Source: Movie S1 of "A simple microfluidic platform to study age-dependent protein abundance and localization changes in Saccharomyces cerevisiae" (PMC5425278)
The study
The authors combine a commercial microfluidic device (CellASIC ONIX, plate Y04C), which holds budding yeast in a flat layer under flowing medium, with a genetic tool, the Mother Enrichment Program (MEP), designed to stop daughter cells proliferating once estradiol is added. They use it to film individual mother cells as they age by repeated division.

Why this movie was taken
It shows wild-type cells, without the MEP, in the device, for comparison with MEP cells in a second movie. Single bright-field panel, 390 by 390 pixels, 90 frames; no fluorescent marker is shown. Cells grow in synthetic complete medium. The paper's general protocol is one image every 20 min for 35 h with a 60X objective, but the interval for this file is not stated, and no clock or scale bar is visible in the frames supplied. Whether these cells received estradiol is not clearly stated. The caption gives no description; the identification rests on the file number and the main text.

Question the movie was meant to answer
How do wild-type cells divide and occupy the chamber over time, and how well can one founder mother cell be followed?

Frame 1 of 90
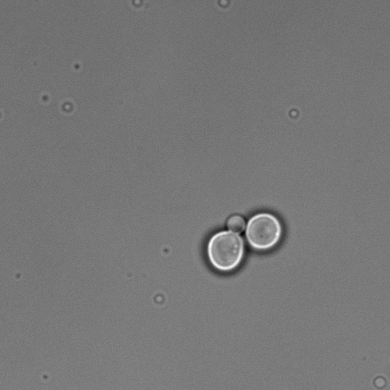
Budding yeast divides asymmetrically. A mother commits to the cycle in late G1, when Cdc42 polarises actin cables and secretion to one cortical site, and new wall and membrane then go almost entirely into a bud. After a nucleus is delivered through the septin-ringed neck, cytokinesis and septum digestion free a smaller daughter. The mother keeps her own wall and ages with each division, in other work by retaining damaged proteins and rDNA circles, while daughters start young. Wild-type daughters also bud once they are large enough, so descendants should multiply geometrically; the movie tests whether one founder can still be followed among them when the chamber holds cells in a flat layer under fresh medium.

At the start, the oval cell is already mid-cycle: it carries a round bud about half its diameter, joined at a narrow neck, which suggests S or G2 phase, although no nucleus is visible to confirm this. The bud also touches the second large cell, but the oval cell's outline tapers toward it, so that cell is probably the mother. The round neighbour shows no bud of its own and is probably in G1. Whether the two are related, and how often each has divided, cannot be told here. Open space surrounds them, so nothing yet crowds their growth.

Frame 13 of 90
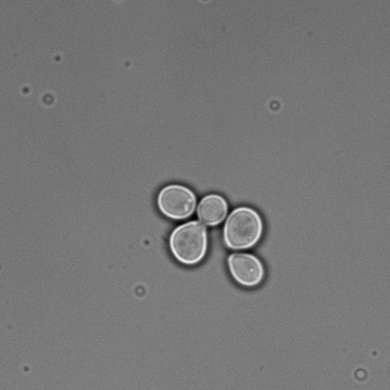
Both starting cells have now completed a bud, and the oval mother is already on her next one, so two cells and a bud have become four cells and a bud. Her first bud swelled while her own size changed little. By frame 7 the neck had opened into a gap, probably as Ace2-induced hydrolases digested the septum. This confirms that the oval cell was the mother. By frame 9 she had rebudded close to the old division site, and her outline still tapers into that second bud. Such axial placement fits haploid Bud3/Axl2 landmarks, though ploidy is not stated.

Her first daughter has enlarged but shows no bud, as expected if small daughters stay longer in G1, diluting the Start inhibitor Whi5. The neighbour, as suspected, was unbudded in G1: it formed a point by frame 5, bore a bud by frame 7, and has now apparently released it. Open space still makes lineage easy to follow.

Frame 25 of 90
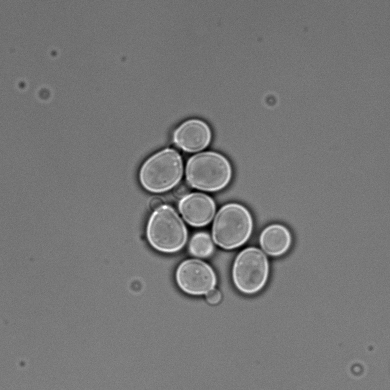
The daughters have now entered the division cycle themselves, so growth is turning geometric: five bodies have become thirteen, including three small buds. The founder keeps a steady rhythm. She released her second daughter and made a third bud by frame 17, and a new small bud at her narrow tip, begun at about frame 24, is probably her fourth. The neighbour rebudded at about frames 14 and 22, so both mothers bud about every eight frames.

The founder rebudded two frames after her first daughter detached, but that daughter, free by frame 7, waited until frame 18. The neighbour rebudded one frame after hers detached at frame 13; that daughter waited until frame 21. This supports a longer, size-dependent G1 in daughters. The neighbour's repeated use of one pole strengthens the case for axial budding.

As the founder's third bud swells, probably driven by turgor, it seems to push older kin away. She remains traceable, but the small bud above her third daughter has no certain parent: lineage ambiguity is beginning.

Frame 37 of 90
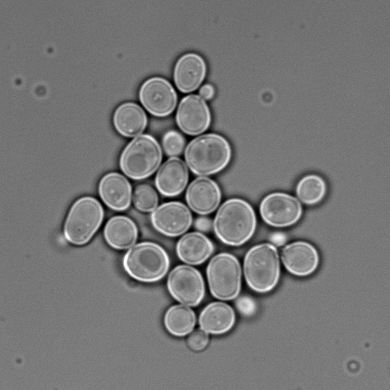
The colony is still growing exponentially. About 13 bodies have become 31 counting buds, a doubling every nine to ten frames and close to the earlier rate, so neither nutrients nor crowding visibly limit it yet. The founder released her fourth daughter by about frame 31 and made a fifth bud by frame 33, keeping her eight-frame rhythm and budding again near her previous site. Her fourth daughter, which emerged around frame 25, shows what looks like a first tiny bud only now, again consistent with a longer daughter G1.

The bud of uncertain parentage probably belonged to the large cell above it, which rebudded from that same corner by frame 31.

Growing buds wedge kin apart, and several are out of focus, probably tilting out of the layer. The founder remains traceable from frame to frame, but now lies among many similar mothers. A budded pair and a lone cell each appeared and vanished, probably carried by flow, so proximity alone cannot prove kinship.

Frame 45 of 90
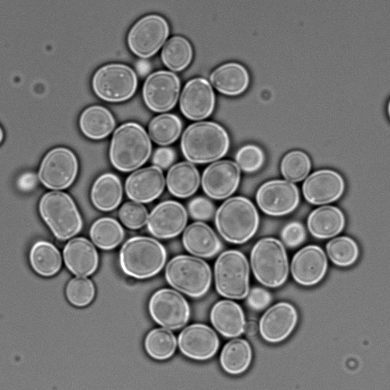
The colony is still expanding through both its old mothers and their progeny. It has gone from 31 bodies to about 48 counting buds, excluding passing cells at the edges. That implies a doubling every 12 to 13 frames, slower than before. Individual cycles argue against exhaustion. The founder, followed without a break, probably began a sixth bud at about frame 39 and had parted from it by frame 45. A large mother at the lower right likewise released a daughter and rebudded at the same tip within about seven to eight frames. Budding in waves and buds hidden above or below the focal plane probably explain the lower count.

An elongated mother beside her also rebudded from her previous corner by frame 44, further support for axial landmarks. Interior buds now swell between several possible parents and push older kin outward; one left-flank cell shifted by about a cell width between frames 42 and 44, then carried a bud on its outer side. Kinship can therefore no longer be read from position, and following the founder requires unbroken tracking. Open medium at the rim still leaves room for growth.

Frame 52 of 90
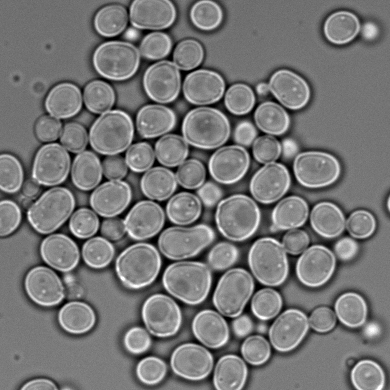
The population is still multiplying without visible restraint. About 48 bodies have become roughly 75 counting buds, excluding apparent passers-by, so doubling takes about 11 frames. This recovery from the last interval's apparent slowdown supports budding in waves and hidden buds over nutrient limitation.

The founder is still identifiable: she has moved little from frame to frame and probably began a seventh bud at about frame 46, keeping her rhythm. Her outline is about a quarter wider than at frame 1, fitting the slow enlargement of mothers with successive divisions reported in other work (PMC5132237).

A mother on the inner right side separated from her daughter by frame 49 and had a distinct new bud at the same corner by frame 50, again fitting axial landmarks guiding Cdc42 beside the last division site. A nearby interior cell instead tapered at one pole by frame 45 and extended a broad lobe there, reaching a peanut shape with no narrow neck, perhaps through prolonged polarised growth or squeezing by neighbours; the bud now beside its tip has no certain parent.

Growth pushes cells outward to the edges of view, and a loose right-flank cell present at frame 51 has left its place by frame 52, probably carried by flow.

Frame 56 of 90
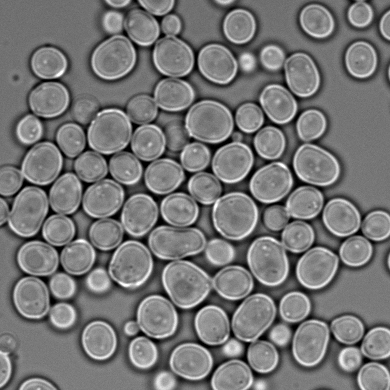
The colony is still growing by repeated budding, with little sign of arrest from crowding. The founder, still traceable, shows an eighth bud on her left side at frame 54, near the sites of her last two; by frame 56 it is a clear sphere against her wall. That keeps her interval near eight frames.

The peanut-shaped cell was not stuck in polarised growth: a bud appeared at its own tip by frame 54 and has enlarged since. The neighbouring bud whose parent was uncertain now clearly joins the mother below, whose outline tapers into it.

In the inner right area, a long-necked pair has just come apart, probably after septum digestion, leaving the mother with a flattened, bright corner. Nearby, a tiny bud at a cell's narrowed tip at frame 54 has become a sphere about half its parent's width, while its parent barely enlarged.

Several interior mothers are growing faint, out-of-focus buds, which supports the idea that crowded cells bud partly above or below the layer and that counts run low. About 90 bodies are in view, but with cells crossing the edges this no longer measures doubling.

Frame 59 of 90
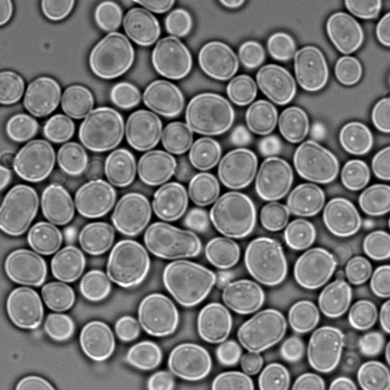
Several established mothers are finishing one cycle and starting the next almost together, direct support for budding in waves. On the right flank, a large mother parted from her daughter by frame 57, carried a faint bud at the same corner by frame 58, and enlarged it by frame 59. Two neighbouring mothers also made faint buds at their old corners by frame 58. The short gap suggests that they were already large enough to pass Start soon after division, with axial landmarks probably steering Cdc42 back to the old site. The pear-shaped mother has also separated; a bright, out-of-focus bud now lies between her tip and her released daughter, probably hers.

A budded pair absent at frame 56 settled among the right-flank cells at frame 57. By frame 59 it had apparently separated, and its larger cell had a tiny bud at the same tip. Incoming cells can therefore multiply inside the colony, so not every neighbour need descend from the two starting cells.

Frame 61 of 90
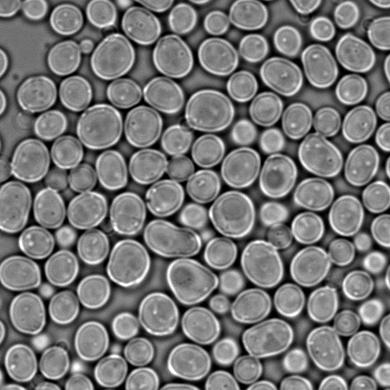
The wave of new buds has moved into fast expansion, with secretion and wall synthesis directed almost wholly into buds while the mothers barely change size. On the right flank, two buds that were faint at frame 59 are now well-formed spheres at their mothers' old corners. A large inner-right mother has likewise grown a round bud at her bright corner; as it swelled, the neighbouring cell shifted focus, probably pushed to another level.

The bright body at the pear-shaped mother's tip enlarged in place, supporting its being her bud. Her large released daughter now has a small body at the end facing that tip. It is probably the daughter's first bud, made soon after separation because she was already big enough for Start; its position would fit axial budding.

Two left-flank mothers also enlarged bright buds. Cells absent at frame 60 now occupy the upper gap, so arrivals from outside view, as well as births, are filling the chamber.

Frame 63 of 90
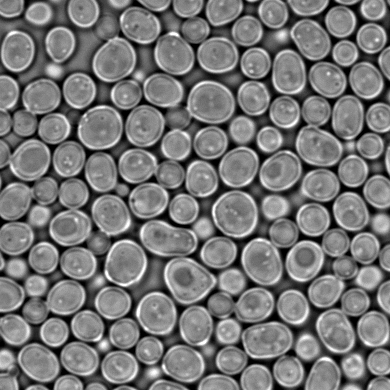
A second group of mothers has passed from bud emergence into rapid bud growth, so the wave is still running. Beside at least four of them (an upper-left mother, the large upper-central one, a left-flank one and a right-flank one), dark specks barely visible at frame 61 have become spheres about half the mother's diameter. The mothers hardly enlarged, as expected if Cdc42-directed secretion is feeding almost entirely into the buds. The founder, still traceable, has a small bright body by the corner where her eighth daughter separated, probably her ninth bud.

The body facing the pear-shaped mother also swelled, and her released daughter's outline now tapers into it, confirming it as the daughter's bud. The peanut-shaped mother's new tip bud enlarged beside an older body, probably her previous daughter.

Several cells show large round compartments, probably vacuoles, but these fade between frames as focus shifts, so they are not evidence of ageing. Displaced and arriving cells have nearly closed the left-side gaps, some sliding by a third of a cell diameter or more between frames 62 and 63, yet budding continues under crowding.

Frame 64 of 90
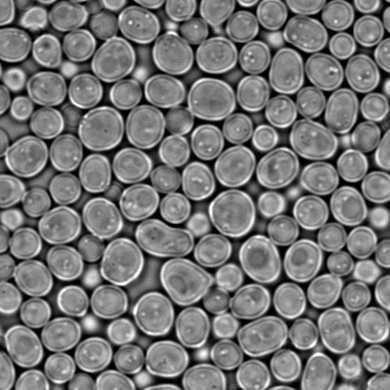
The crowded colony is rearranging while the wave of budding continues. On the lower left, a small mother with a bright bud has slid most of a cell diameter inward, between two former neighbours. One of these, with its dark bud still attached, was displaced outward and turned. An upper-left pair also pivoted as a unit. The cells on the right moved too, but together and in one direction, by only about a seventh of a cell diameter, toward the last gaps on the left. The movement is therefore not one uniform drift: a block is advancing while cells at its far side are shuffled. Local growth pressure probably gave way, perhaps aided by flow. The necks survived these turns, as expected before septum digestion, so attached pairs stay traceable while other neighbour relationships are lost.

New growth continues too: a bright bud now caps the upper-central mother's tip, and another has become distinct at the lower tip of a lower-central mother, probably through renewed Cdc42-directed secretion. Buds already bright on the lower left swelled further. Crowding therefore scrambles positions without visibly halting division.

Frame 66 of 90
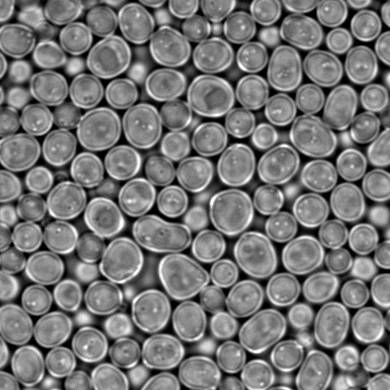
Crowded cells are still flowing into the last gaps while their neighbours keep budding. On the left, several cells slid by about a quarter to a third of a diameter by frame 65, and one by more than half, closing the remaining gap and the space left behind. They had nearly settled by frame 66, as expected if built-up growth pressure was released in a burst.

Bud growth is steadier. A lower-left mother had a faint speck on her flank at frame 65 and a distinct small bud by frame 66, while the bright bud just above swelled through both frames. On the lower right, a small bud enlarged between two possible mothers as a neighbouring cell moved aside and lost focus, probably lifted to another level. Conversely, the pear-shaped mother's bud came into focus beside her tip, so bodies also drop back into the layer; I cannot see whether its septum has split.

The peanut-shaped mother's large compartment, probably a vacuole, showed only at frame 65, again too transient to indicate ageing.

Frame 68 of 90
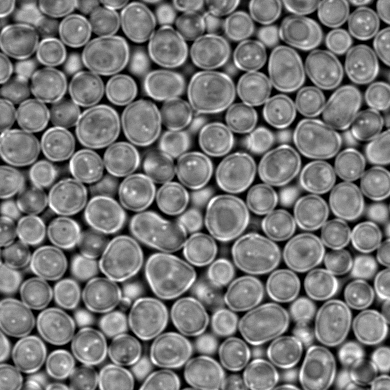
Crowded cells are now turning as well as sliding, while new buds keep expanding in the spaces between them. The large mother right of the pear-shaped one swung her long axis from steep to nearly horizontal, mostly by frame 67. An upper-left mother reoriented similarly by frame 68, and the peanut-shaped cell pivoted with a bright body still against her end, probably her bud. Round, wall-bound yeast can probably roll past one another when neighbours' growth loads them unevenly.

The pear-shaped mother shifted away from her daughter's side by frame 68, and a bright, defocused body now lies at her tip with a darker one beyond. She may have released the earlier bud and rebudded, but tilting of the same bud would look alike.

Small bright buds at the upper centre and lower left widened steadily, so secretion into buds continues. Large compartments faded in one mother and appeared in others, again fitting vacuoles crossing the focal plane.

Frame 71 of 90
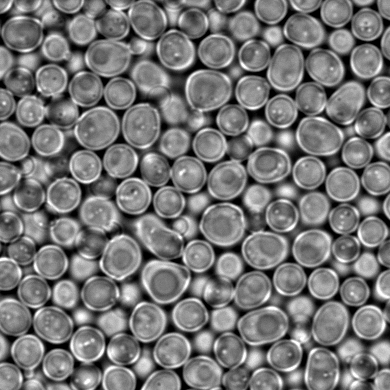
Mothers on the inner right side are beginning another round of budding, even where space is tight. One bears a dark bud at her upper tip that was only a hint at frame 69. Another's bud, faint at frame 68, has swelled against her upper edge; the small cell above it lost focus by frame 70, probably levered to another level. Both mothers show tiny ridges near these sites, possibly bud scars, which would again fit axial landmarks.

On the upper left, an oval cell slid and defocused while a small dark body enlarged at its lower edge, probably a bud. Overlapping outlines on the left suggest that cells now stack.

Two bodies still lie beyond the pear-shaped mother's tip, which favours release and rebudding over one tilted bud, though parentage is unproven. Her large compartment, and those in several neighbouring mothers, now persist across frames, so I was too quick to call all of these transient. They are probably vacuoles, but without known cell ages they do not demonstrate ageing.

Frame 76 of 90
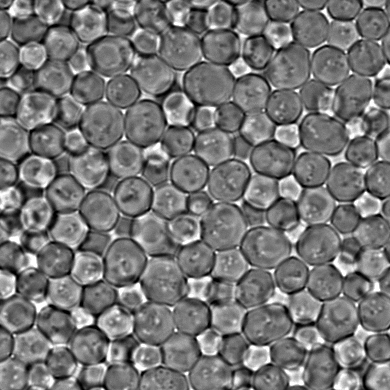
Mothers continue to bud in the packed layer. The oval mother in the lower left had a blurred bright body at her right edge at frame 71; by frame 75 it was a distinct sphere, probably her bud, while she barely enlarged. The large mother above her is the founder, still traceable by her small moves from frame to frame. She had a tiny bright body at her lower flank only at frame 75, a possible new bud. Another small sphere sharpened beside the large upper-left mother, but a smaller neighbour could equally be its parent.

The abrupt change to polygonal, dark-walled cells at frame 76 is mainly a focus shift: most cells keep their places, so they did not suddenly swell or die. This plane outlines many bodies that were only blurs, supporting the view that cells sit at several heights and counts ran low. At frame 51 the same dark-walled look left loosely spaced cells rounded, so the angular contacts here probably reflect tight packing, though defocus may exaggerate them. Several large compartments had already faded by frame 75, so their persistence was weaker than I suggested.

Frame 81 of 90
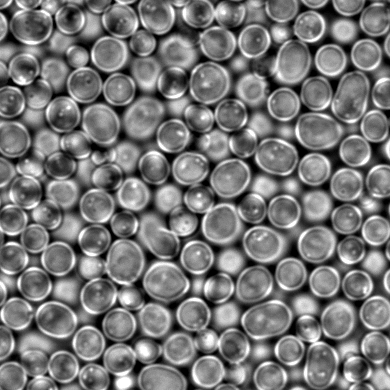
The crowded yeast now look stacked rather than simply squeezed into one layer. Most keep their places, apart from modest shifts that came mainly between frames 77 and 78. The return to round outlines at frame 81 is a focus change, not a relaxation of the cells. Turgor presses outward against a stiff glucan wall, so cells probably flatten only slightly where they touch, and growth would push neighbours sideways or to another height before denting them much. Blurred bodies in the spaces between sharp cells fit that view.

In the lower-left interior, the peanut-shaped mother has one sharp lobe and one blurred lobe. Her upper lobe was already losing focus before frame 76, so she is probably tilted, with one end lifted out of the layer. The founder still lies beside her and the pear-shaped mother, and all three kept their places through the focus changes. Small bodies flank them, but their parents are unclear. Bodies that sharpened only with the refocus cannot be counted as births, so this interval shows neither clear new budding nor arrest.

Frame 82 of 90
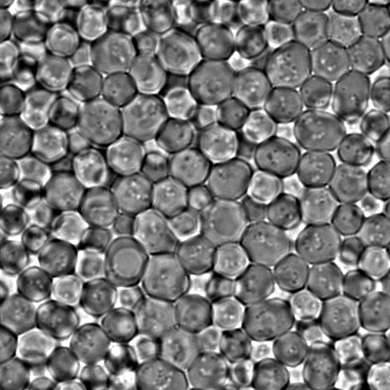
The yeast probably made little real progress over this single frame; a focus change accounts for most of the difference. Nearly every right-hand cell keeps its place while its round outline becomes angular, and turgid, glucan-walled cells would not all reshape and enlarge together so quickly. Blurred bodies between neighbours now show as outlined, granular small cells, so they were already present at another height rather than newly born.

Sharp cytoplasmic granules, possibly lipid droplets or other inclusions, suggest this plane passes through many cell bodies. Packed cells may really touch and flatten slightly, though their extent remains uncertain.

The peanut-shaped mother, split into sharp and blurred lobes at frame 81, now has one continuous outline, which supports her being a single tilted cell. The large cell with a broad inner ring beside her is the founder. The ring is probably a vacuole, and although she has made at least eight buds, one view of it says nothing about her age.

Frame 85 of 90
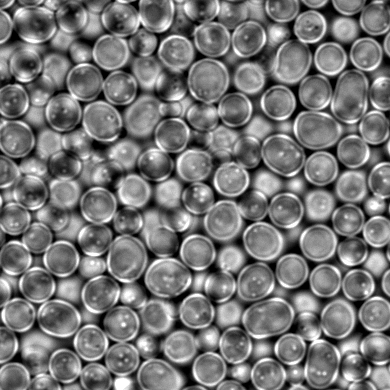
The packed yeast show no clear new round of budding or separation here, and most stay in place, so crowding and stacking now limit what can be read about division. The shared switch from angular to round outlines at frame 85 is another focus change, not osmotic shrinkage: it reverses the change at frame 82, with most cells otherwise in place. Small cells that were bright and angular between their neighbours now appear as blurred discs in the same spots, strengthening the case for cells at several heights.

Cytoplasmic granules changed arrangement within several cells from frame to frame, as expected for organelles or inclusions moving in fluid cytoplasm, though small focus shifts could contribute. The founder's broad ring became bands at frame 83 and a faint curved boundary by frame 85. A vacuole changing shape is likely, but another cell above or below could look similar.

The peanut-shaped mother again shows one sharp and one blurred end, as at frame 81, so her appearance follows the focal plane and she probably remains tilted.

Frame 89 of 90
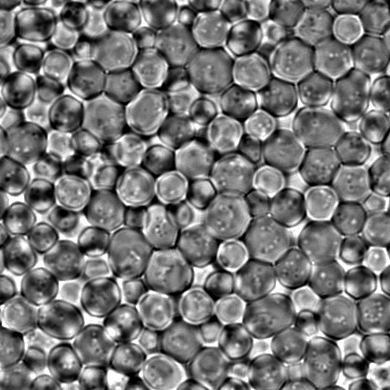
The packed yeast are still trading heights, although most keep their places and no birth or separation is clear. An upper-central cell lost its sharp outline at frame 87, alone among steady neighbours. At frame 89 it has the bright rim shared by cells that had been blurred discs, so it probably moved to another level. A lower-central cell did the reverse, sharpening by frame 87 and now matching the darker cells. Uneven growth or flow could tip cells past one another this way.

A small dark body also sharpened by frame 86 beside a large upper-right cell that tapers toward it. It could be her bud, but a cell changing height would look alike.

The angular outlines at frame 89 are another shared focus change, not sudden growth. The peanut-shaped mother merges again into one outline, as at frame 82, fitting one tilted cell. The founder keeps her place beside her, but her broad ring, gone from frame 86, remains weak evidence for a vacuole, and a blurred body against her left side cannot be read as a bud or a neighbour.

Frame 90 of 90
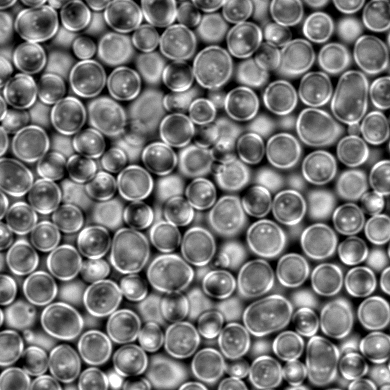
The yeast end the movie packed and stacked, with no clear birth, separation or arrest over this last frame. The return to round outlines is another shared focus change, as nearly every cell keeps its place. Cells with bright rims at frame 89 now appear as blurred discs among sharp neighbours, further support for cells resting at several heights. The peanut-shaped mother again shows one sharp and one blurred end, as expected if she still lies tilted. A tiny body beside a tapering right-flank cell could be a young bud, but one refocused frame cannot prove it.

Wild-type budding has answered the movie's question. The founder is still in view beside the pear-shaped mother and can be followed frame by frame from the start, with eight buds and probably a ninth by about frame 63. After that her fertile daughters, incoming cells and stacking hide who buds from whom, well before ageing could be judged. Her body stays traceable, but her division record is lost. In other work, the MEP avoids this by deleting the essential genes *UBC9* and *CDC20* in daughters, so mothers remain traceable.

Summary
Budding yeast build each daughter by directing secretion and wall growth into a bud, while the mother enlarges only slowly: the founder's outline widened by about a quarter between frames 1 and 49. At frame 1, a budded founder and an unbudded neighbour lay in open medium. Both mothers rebudded about every eight frames, one or two frames after releasing a daughter. Their first daughters detached at about frames 7 and 13 but did not bud until frames 18 and 21, probably because small daughters spend longer in G1. Visible bodies, counting buds, rose from three to five (frame 13), 13 (25), 31 (37), 48 (45) and 75 (52), doubling in roughly 9-13 frames. Arriving cells later mixed with these families. Budding came in a loose wave around frames 58-64 despite crowding. At frames 62-68 the packed cells slid and turned, fastest before frame 65, probably as growth pressure gave way. By frames 76-90 they lay at several heights, where focus changes hid births, so late division cannot be judged. The frame interval is not stated, so these rates cannot be turned into hours.

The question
Largely answered. The movie clearly shows how wild-type cells fill the chamber: fertile daughters multiply (frames 13-52), the field is packed by frame 64, and cells lie at several heights by frames 76-90. The founder can be followed frame by frame to the end, because she moves little between frames. She made eight buds by frame 54, the later ones assigned with less confidence, and probably a ninth by frame 63. After that crowding and stacking hide which buds are hers, so her body remains traceable but her division count does not. Eight or nine buds fall well short of a lifespan (medians of about 16-26 divisions in other microfluidic work, PMC5132237), so the movie cannot show ageing to its end. In the companion MEP movie, open medium still remains at frame 90 and many cells are large and separately outlined, which fits daughters that have stopped multiplying; with one field each, this is only a comparison by eye.

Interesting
Repeated budding beside the previous site, in the founder, her neighbour and several later mothers, could reflect axial Bud3/Axl2 landmarks and a haploid strain. I am moderately sure of the pattern, less of the ploidy. Bud-scar staining, DNA content and *BUD3* deletion would test it.

The pear- and peanut-shaped mothers (frames 52-68) kept budding from their tips. The peanut shape arose as a broad lobe grew from one pole at frames 45-52. It may record prolonged polarised growth, perhaps through a Swe1-dependent delay, or squeezing by neighbours. The shapes are clear; the cause is a guess. Fluorescent septin and Cdc42 reporters, *SWE1* deletion and growth at different densities would separate these.

Budding continued through crowding to at least about frame 75, with bursts of sliding and turning, so growing yeast may relieve pressure by moving neighbours sideways or to another height. In other work, growth-induced pressure in closed chambers slows growth and division (PMC11809470). I am confident about the movement, less about its cause, since flow could contribute. Z-stacks with nuclear and membrane markers, while varying flow and chamber height, would test this and show whether division later slows.

